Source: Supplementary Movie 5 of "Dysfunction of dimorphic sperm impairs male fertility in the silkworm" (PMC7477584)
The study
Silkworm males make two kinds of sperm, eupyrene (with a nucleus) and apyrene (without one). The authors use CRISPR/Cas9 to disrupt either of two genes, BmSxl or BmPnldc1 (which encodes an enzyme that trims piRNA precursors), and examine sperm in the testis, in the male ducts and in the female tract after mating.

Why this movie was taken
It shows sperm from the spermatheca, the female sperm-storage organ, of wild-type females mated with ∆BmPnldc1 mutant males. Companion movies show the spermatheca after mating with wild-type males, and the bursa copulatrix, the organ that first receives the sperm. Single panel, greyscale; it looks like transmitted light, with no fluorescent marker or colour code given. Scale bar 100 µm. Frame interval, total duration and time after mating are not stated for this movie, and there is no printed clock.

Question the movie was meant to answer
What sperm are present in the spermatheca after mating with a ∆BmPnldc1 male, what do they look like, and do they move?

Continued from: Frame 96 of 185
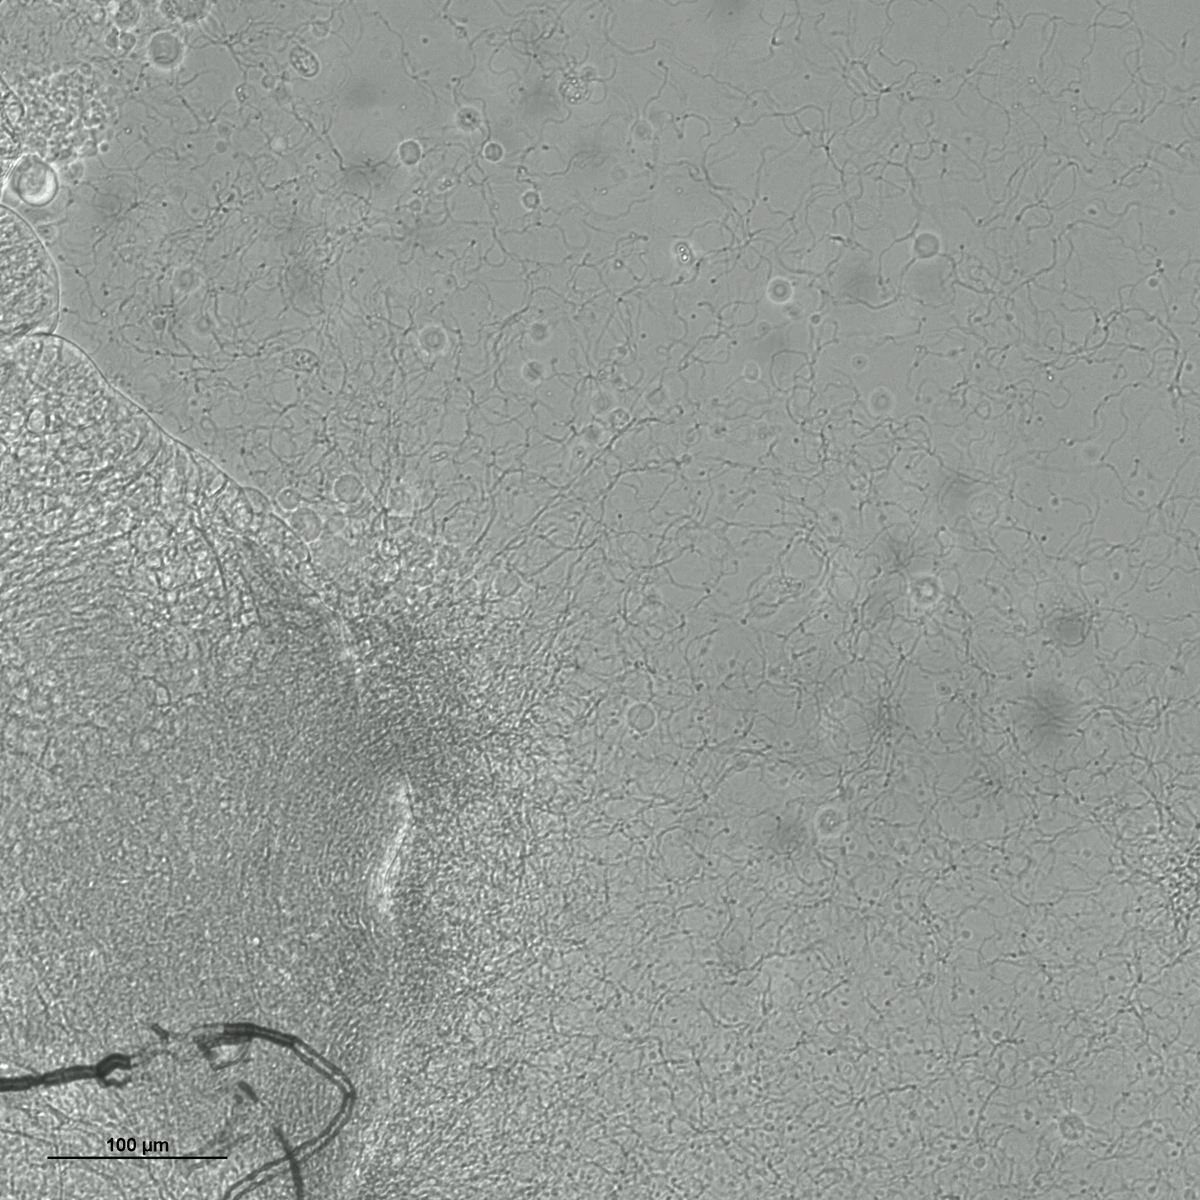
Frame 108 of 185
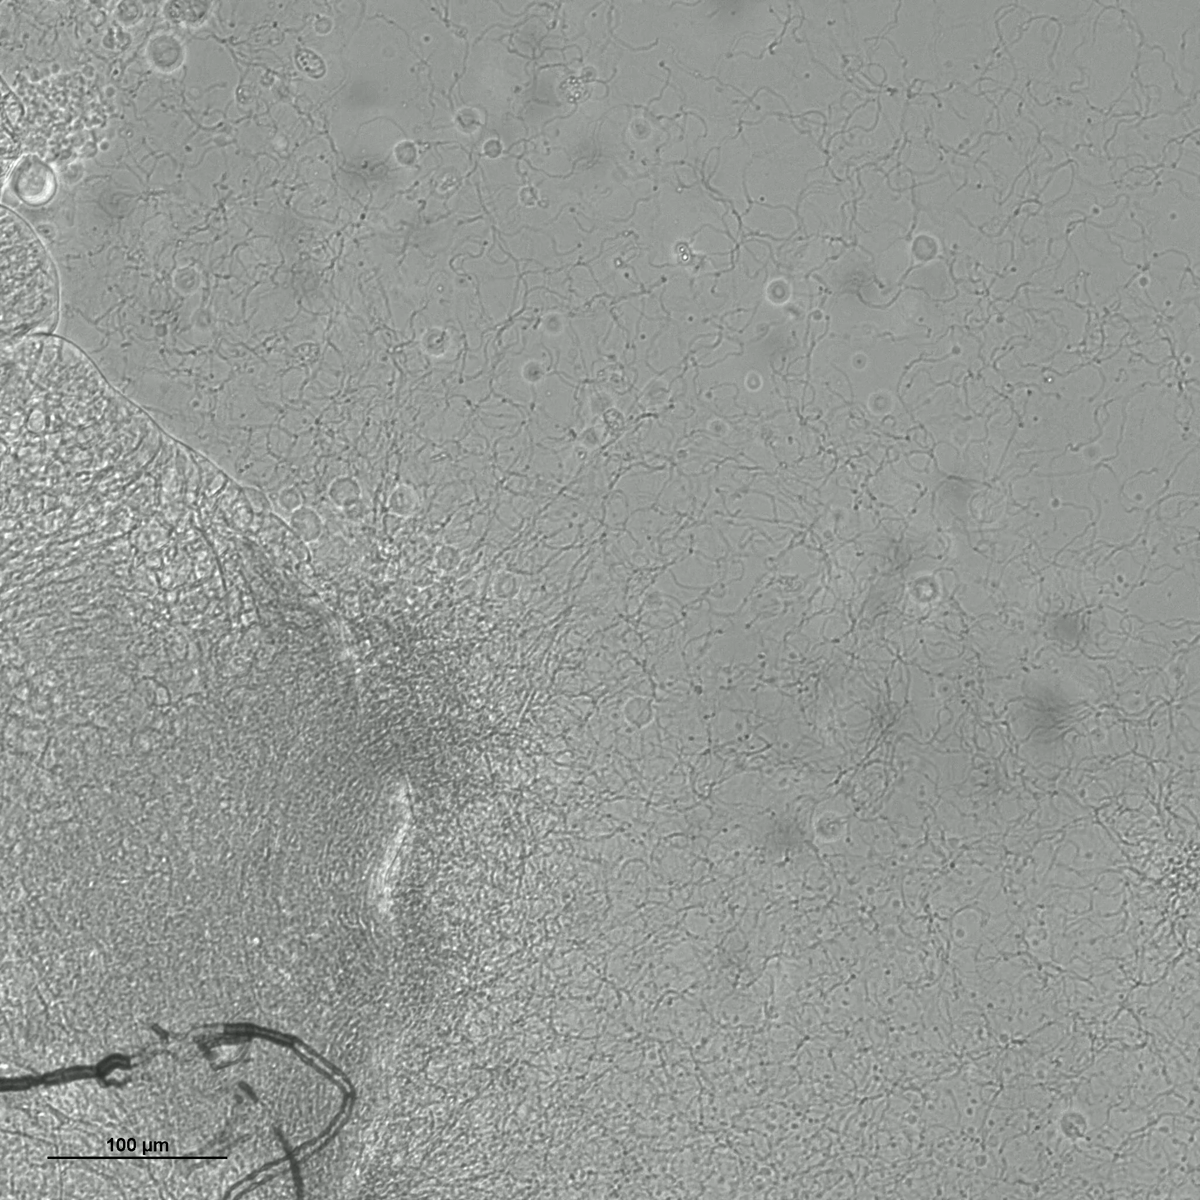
The sperm keep beating within the same network, and the contact at the small round body beyond the dense mass persists: its flagella still lie together there, while the oblique strands running back toward the mass are repeatedly redrawn. The flagellum that had curved up to another round body no longer clearly reaches it, which fits the brief catching suggested last time, though it may simply have left focus.

One round body near the organ moves about 8-9 µm outward in stages, the largest shift so far, while its neighbour about 25 µm away stays put and others move only 2-5 µm in differing directions. Beating flagella probably push the mobile body, and the still one may be stuck.

The ring and star-like tuft that had sharpened blur again, confirming that focus or depth varies. At the far clump the radiating filaments are rearranged, but it keeps its place, as do the dense mass and wall. The sperm therefore stay motile without net migration, their type still undetermined.

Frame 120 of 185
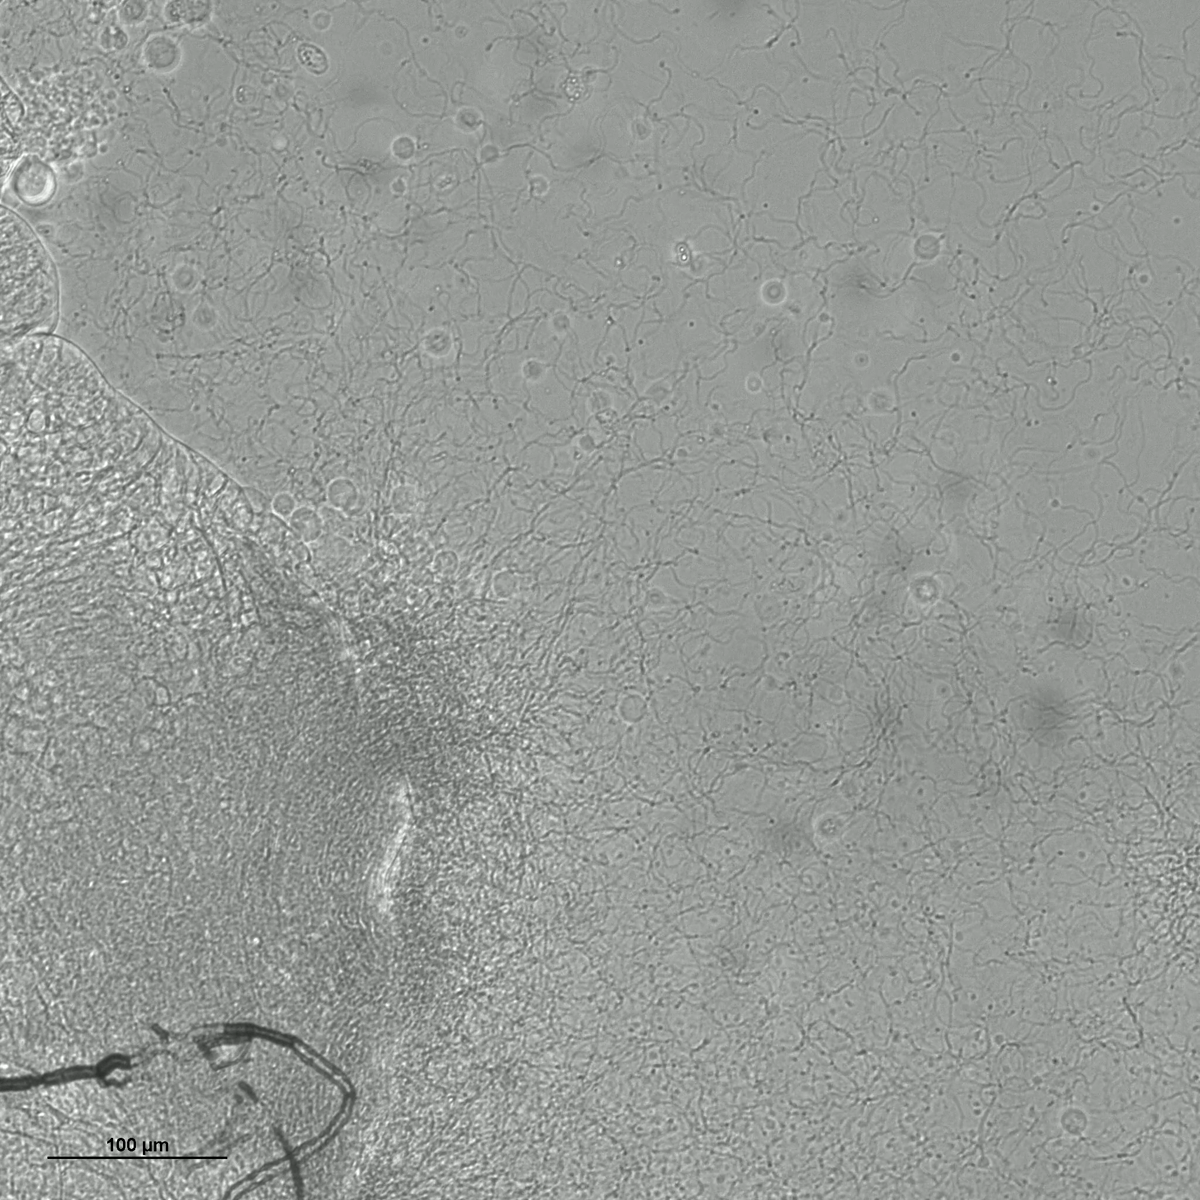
The sperm are still beating, and one of their longest-lived contacts is now loosening. At the small round body beyond the dense mass, the dark strand of flagella persists early in the interval, then thins and opens, and by the end mainly separate crossing threads are clear there. This supports snagging or weak adhesion that bending can undo, although part of the strand may have left focus. Elsewhere, flagella draw together in the open fluid into a darker oblique strand, so contacts form as others fail and the network as a whole neither disperses nor condenses.

A few round bodies shift 4-5 µm, some outward and some toward the organ, while most move about 1 µm, so stirring remains local. Several blurred clumps fade without moving, probably a focus change.

The dense mass keeps its edge, and the far clump holds its place with its filaments rearranged. The sperm remain motile without net migration; their type is still undetermined.

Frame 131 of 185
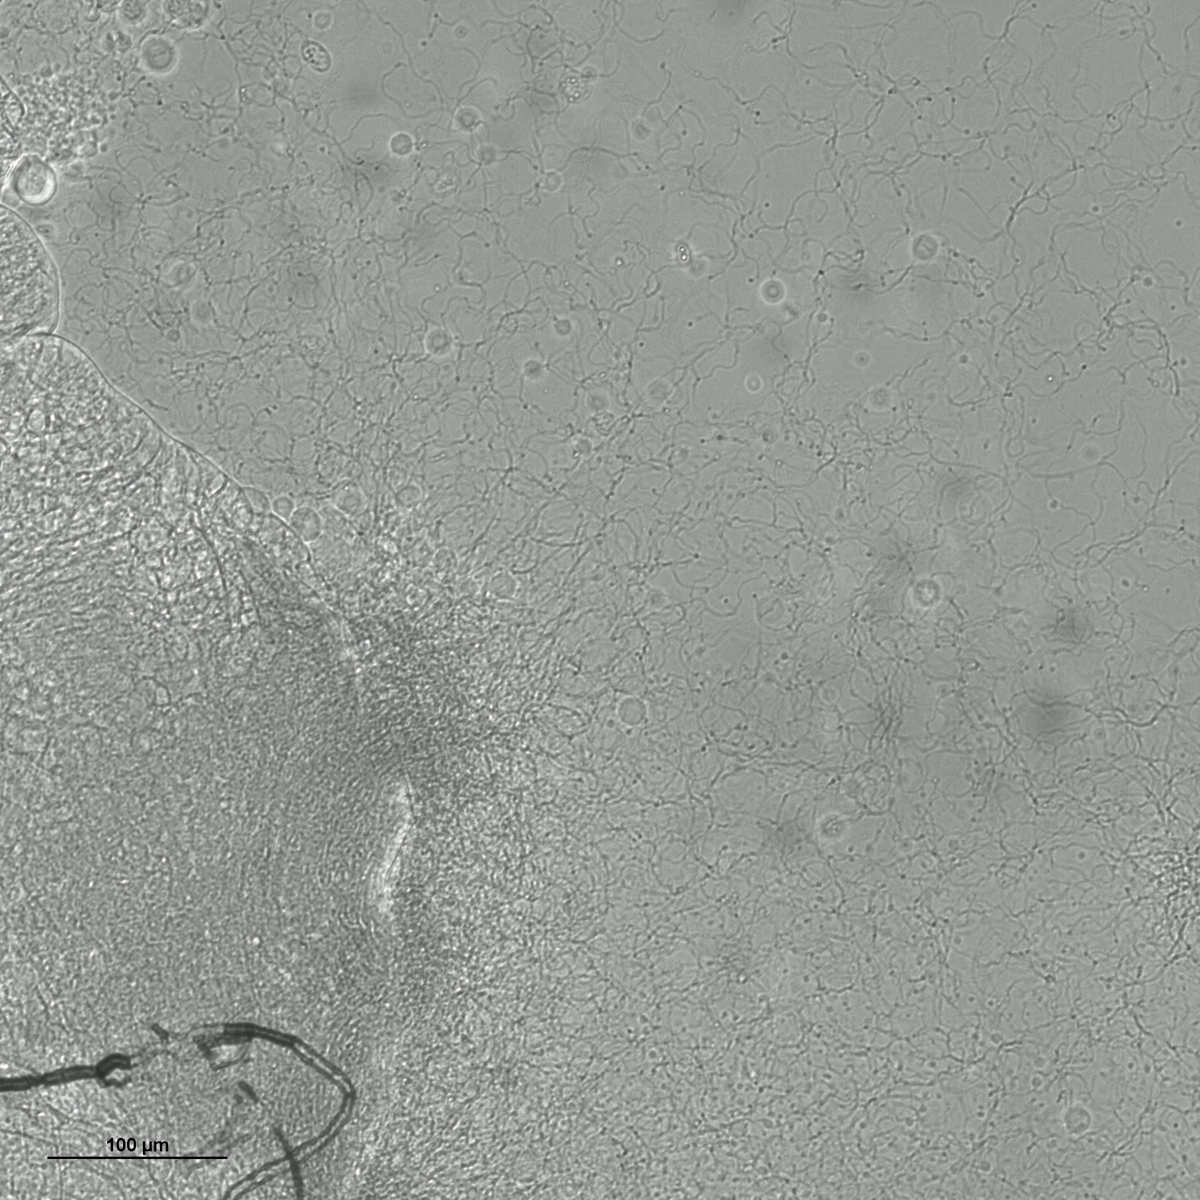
The sperm are still beating within the same network, and this interval mainly shows that their activity persists without migration. Beside the spermathecal wall, a nearly straight flagellar strand is replaced by curved, crossing threads. Farther out the free flagella also take new paths, while a thick oblique strand far from the organ stays recognisable though its course changes. Bending thus continues to act on segments that are probably held at a few points.

Round bodies move little: most shift by about 1 µm, and the few that move 4-5 µm go in differing directions. Local pushing by flagella still explains this better than a current.

The far clump and several out-of-focus tufts keep their places, so these are probably anchored to glass or to a tangle at another depth. The dense mass keeps its edge, and nothing here identifies apyrene or eupyrene sperm.

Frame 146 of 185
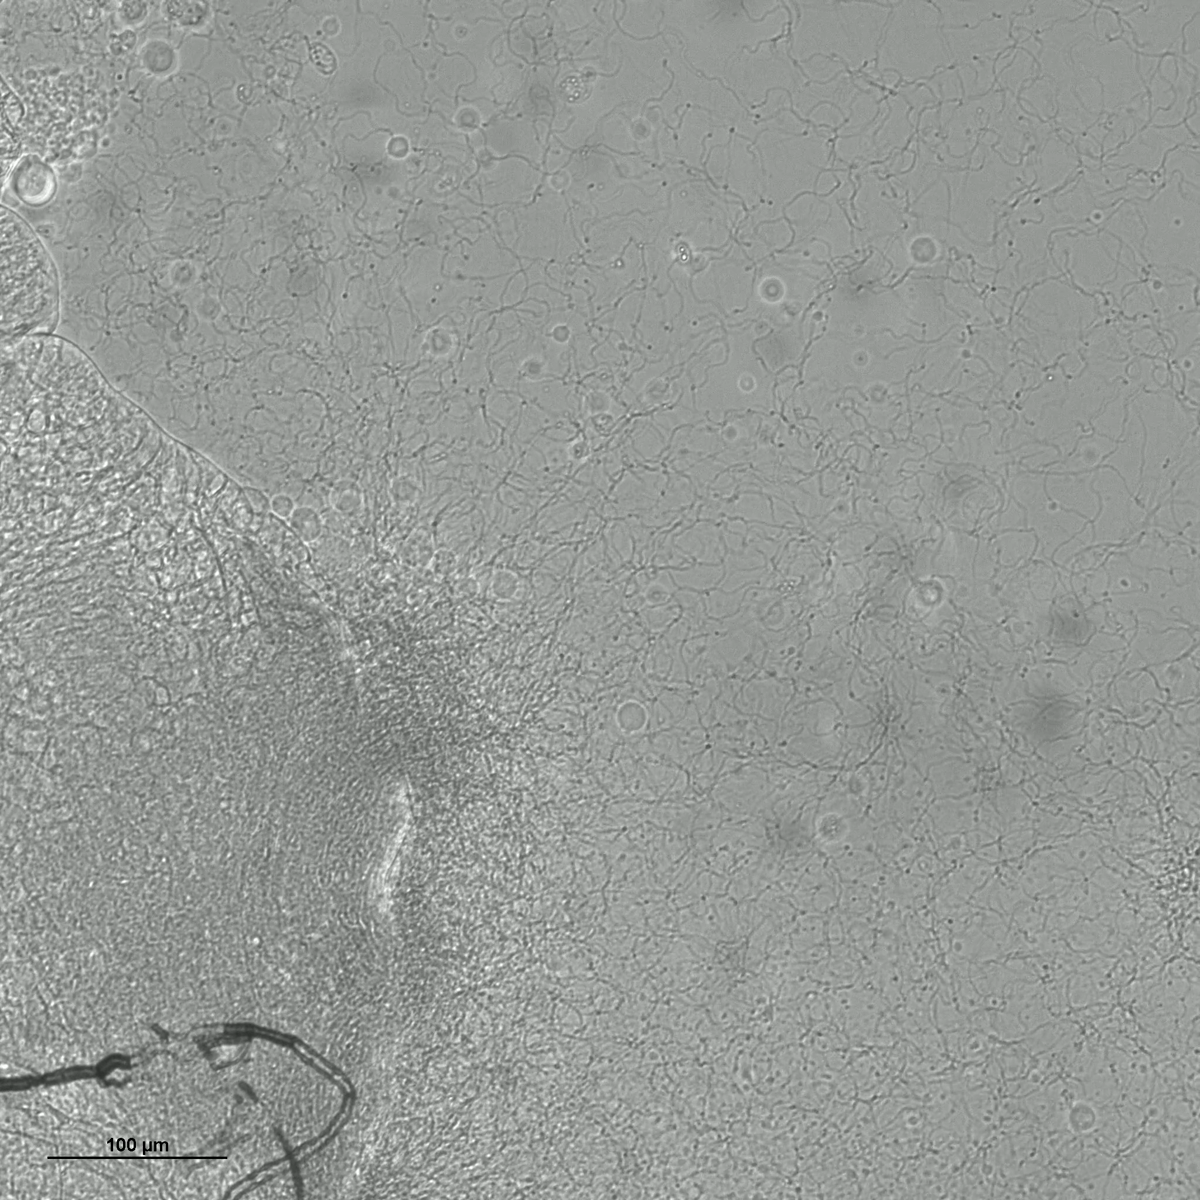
The sperm keep beating, and flagellar contacts are still turning over. The thick oblique strand far from the organ, still recognisable last time, has opened into thinner, separate threads. Nearer the dense mass, flagella gather into a darker strand beside a pair of small round bodies, and roughly upright strands are again evident just outside the spermathecal wall. Loss in one place and gain in another fits snagging or weak adhesion that axonemal bending makes and breaks. It does not suggest sperm bundles maturing or falling apart.

One round body near the organ's lobed tissue moves about 6-7 µm outward, another farther out moves about 4 µm toward the organ, and several barely shift, so stirring remains local. A blurred tuft beyond the mass sharpens into radiating filaments, and grainy round bodies come into view nearby, probably through a focus change rather than new arrivals.

The dense mass and far clump hold their places: motility persists without net migration, and sperm type is still undetermined.

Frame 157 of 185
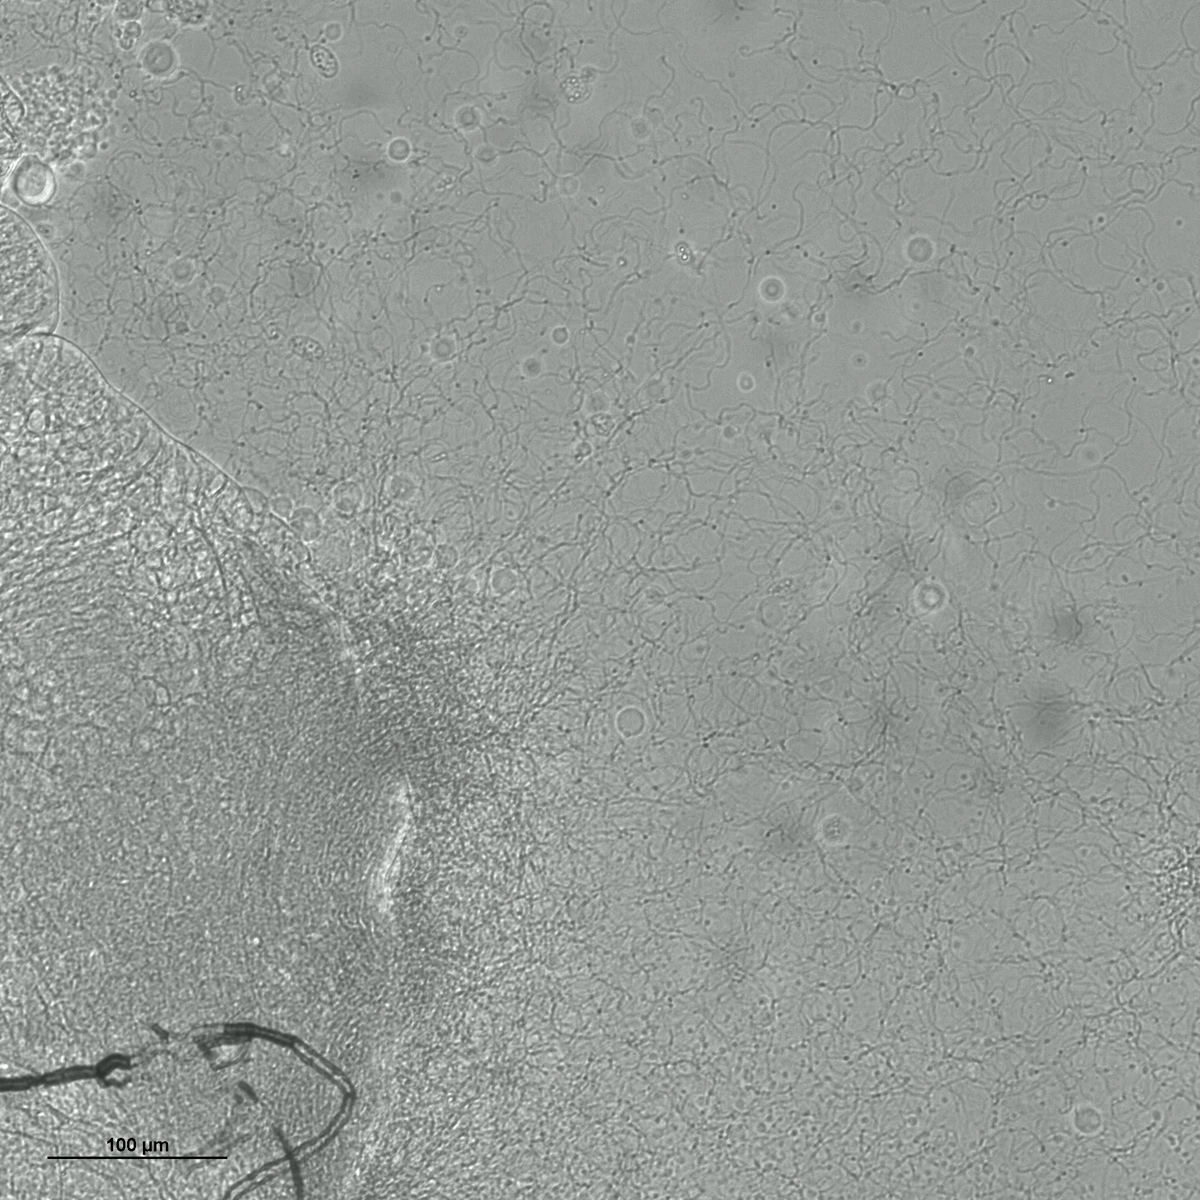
The sperm are still bending in place, and the contact beside the pair of small round bodies proves durable. The oblique strand of flagella there can be followed through most of the interval, though its course keeps shifting, and only at the end does it thin into fainter threads just beside the bodies while both its ends stay visible. The upright strands just outside the spermathecal wall are less distinct. Beyond the dense mass, the curved flagella leading to the star-like tuft are rearranged and their arc is gradually lost. The tuft blurs but keeps its position, so focus may explain part of this fading, though not the new paths of sharply seen threads nearby.

Most round bodies now shift by only about 1-4 µm and several hardly move, so flagellar shapes change without matching transport of their surroundings. This again favours active bending over a current. The smaller shifts do not show that the sperm are tiring, because many free threads still take new courses.

The far clump, dense mass and wall hold their places. Motility persists without net migration, and the images still cannot assign these sperm to either type.

